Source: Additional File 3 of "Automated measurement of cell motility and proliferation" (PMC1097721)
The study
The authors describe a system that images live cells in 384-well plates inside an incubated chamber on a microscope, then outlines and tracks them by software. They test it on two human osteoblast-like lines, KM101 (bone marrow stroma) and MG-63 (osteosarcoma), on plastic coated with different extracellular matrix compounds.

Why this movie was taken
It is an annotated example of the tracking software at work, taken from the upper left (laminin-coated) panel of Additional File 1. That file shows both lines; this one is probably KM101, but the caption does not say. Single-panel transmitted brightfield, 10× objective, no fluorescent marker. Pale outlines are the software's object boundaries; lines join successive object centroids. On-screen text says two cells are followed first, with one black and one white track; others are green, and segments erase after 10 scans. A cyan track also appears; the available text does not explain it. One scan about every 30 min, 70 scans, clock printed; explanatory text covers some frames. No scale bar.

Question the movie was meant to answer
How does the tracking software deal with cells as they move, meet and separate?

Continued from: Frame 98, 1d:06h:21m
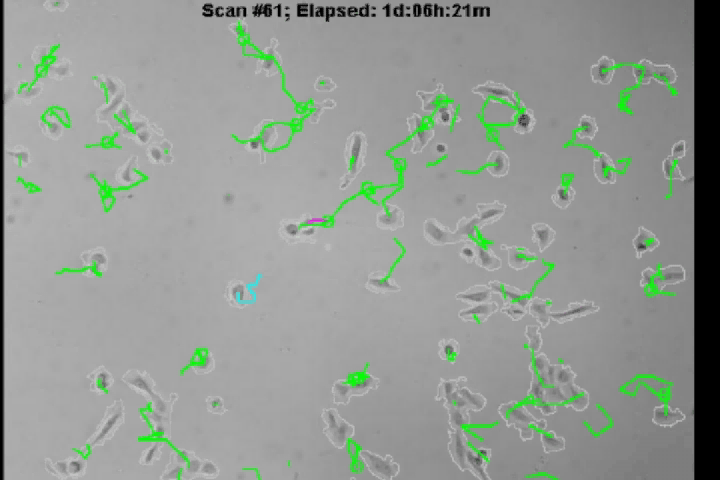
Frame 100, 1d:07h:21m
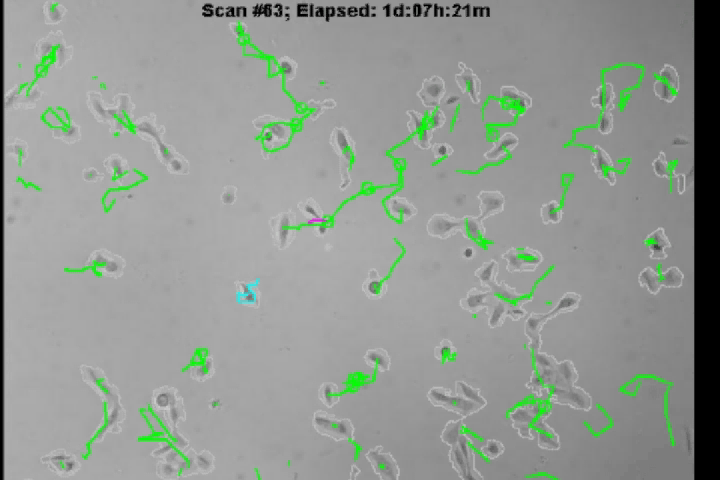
The cells keep contracting, stretching and changing partners. Near mid-field, a broad cell stretched sideways by 1d 06h 55m, then became compact and round with a dark centre by 1d 07h 21m. That could be mitotic rounding, but actomyosin contraction after adhesion release fits too; cleavage would decide. Below it, one elongated object separated into two cells without visible rounding, favouring neighbours parting over division.

At lower right, an elongated cell beside another body has become a dumbbell with a thin neck, probably a stretched contact or unreleased tail between bodies pulling apart. Its neighbour at right crawled quickly downward, then apparently thinned near the field edge, where its outline disappeared.

The small dark body near the central cells stayed put as its touching neighbour left, further evidence that crawling cells pass over or around it. The dark ringed body again shifted with a flat cell, supporting passive transport. The cyan-tracked cell reshaped but largely retraced its ground, so its polarity is still short-lived.

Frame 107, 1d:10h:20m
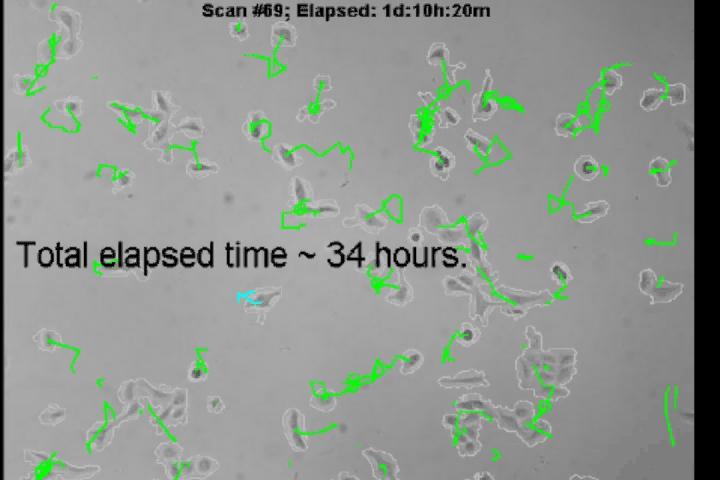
The cells are still dividing, migrating and exchanging partners after about 34 hours, with no confluent sheet. The mid-field cell that had rounded was already two dark bodies by 1d 07h 51m; these flattened and diverged by 1d 08h 51m and were separate elongated cells by 1d 09h 50m. Spindle, round, doubled and respread in about 2.5 h is the order expected of division, so mitotic rounding is now the best reading. A lower-left cell that was round and ringed at 1d 07h 21m also became two bodies by 1d 07h 51m, and they stayed in a small cluster. A cell at upper right now looks dark and round with a wide pale rim; it could be mitotic or loosely attached, and the movie ends too soon to tell.

The lower-right dumbbell parted within 30 minutes, supporting my stretched-contact reading. At upper left, linked cells narrowed to a thin neck, parted by 1d 08h 21m, and the upper one joined neighbours, probably through contraction followed by fresh protrusion.

Right of centre, separate groups have joined into a long branching chain, while a compact cluster has formed below. Contacts are therefore increasing locally, but earlier turnover argues against assuming stable cohesion.

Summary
The cells, probably KM101, crawl on laminin. In adherent cells generally, integrins grip the substrate, actin pushes protrusions forward and myosin II retracts the rear, though none of these molecules is visible here. Many cells began compact; by 7 h 19 min some had polarised and moved several body lengths. The followed cells met by 10 h 19 min, parted by 11 h 19 min, touched again from 11 h 49 min to 12 h 48 min, were apart at 13 h 18 min and met a third time at 16 h 18 min. They stayed two bodies throughout, reshaping and pivoting without fusing. A third cell joined the upper one by 16 h 48 min and parted from it by 20 h 21 min. Elsewhere, groups loosened and re-formed and polarity often reversed, so contacts were mostly temporary. Cells also proliferated: after about 19 h, many spindle-shaped cells rounded, became two bodies within about an hour and respread. A rough automated count of dark cell bodies rises from about 45 at 18 h 21 min to about 70 at the end. At about 34 h the cells formed chains and clusters but no confluent sheet.

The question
The movie answers clearly for the followed pair and only partly for tracking in general. Moving cells are linked by successive centroids. Touching cells become one object, whose shared centroid makes the false hook in the black track at 10 h 19 min. When the cells separated for one scan at 11 h 19 min, the right-hand cell was ignored as a flash. The split at 13 h 18 min started two new tracks, confirmed by the caption at 13 h 48 min, and the linking segments were withheld from output. After the third contact the lower cell again received a fresh track, which is the cyan one, so the software does not carry identity through contact. Accuracy is untested: there is no independent identity marker, half-hour gaps hide events, faint cells lose outlines, and several stationary marks, probably debris, are outlined on and off as if they were cells.

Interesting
1. Contact did not produce lasting avoidance: the pair re-met within an hour of first parting and again about three hours later. Polarity may reset quickly, or a thin tether may remain. In neural crest cells, N-cadherin contacts trigger loss of matrix adhesions at the collision site (PMC5988567); whether that happens here is unknown. I am confident of the re-meetings but unsure of the cause. Imaging every minute with membrane and F-actin labels, with and without N-cadherin blockade, would help separate these.

2. The dark ringed body stayed round for many hours and repeatedly shifted with flat cells; one such neighbour divided at about 20 h 51 min while the ringed body did not. Another dark body at far right moved only after a cell reached it. Crawling cells may carry poorly attached or dying cells. Passive transport is fairly likely; viability is unknown. Viability and caspase dyes, plus beads as inert cargo, would test this.

3. Cells were more clustered at the end, in a branching chain and a compact group at lower right. Division now looks a likely contributor, and the longer film of the same well shows nearly the whole field covered by scan 227; strengthening adhesion could add to it. Nuclear labels with lineage tracking, cadherin imaging and a division block would distinguish them.

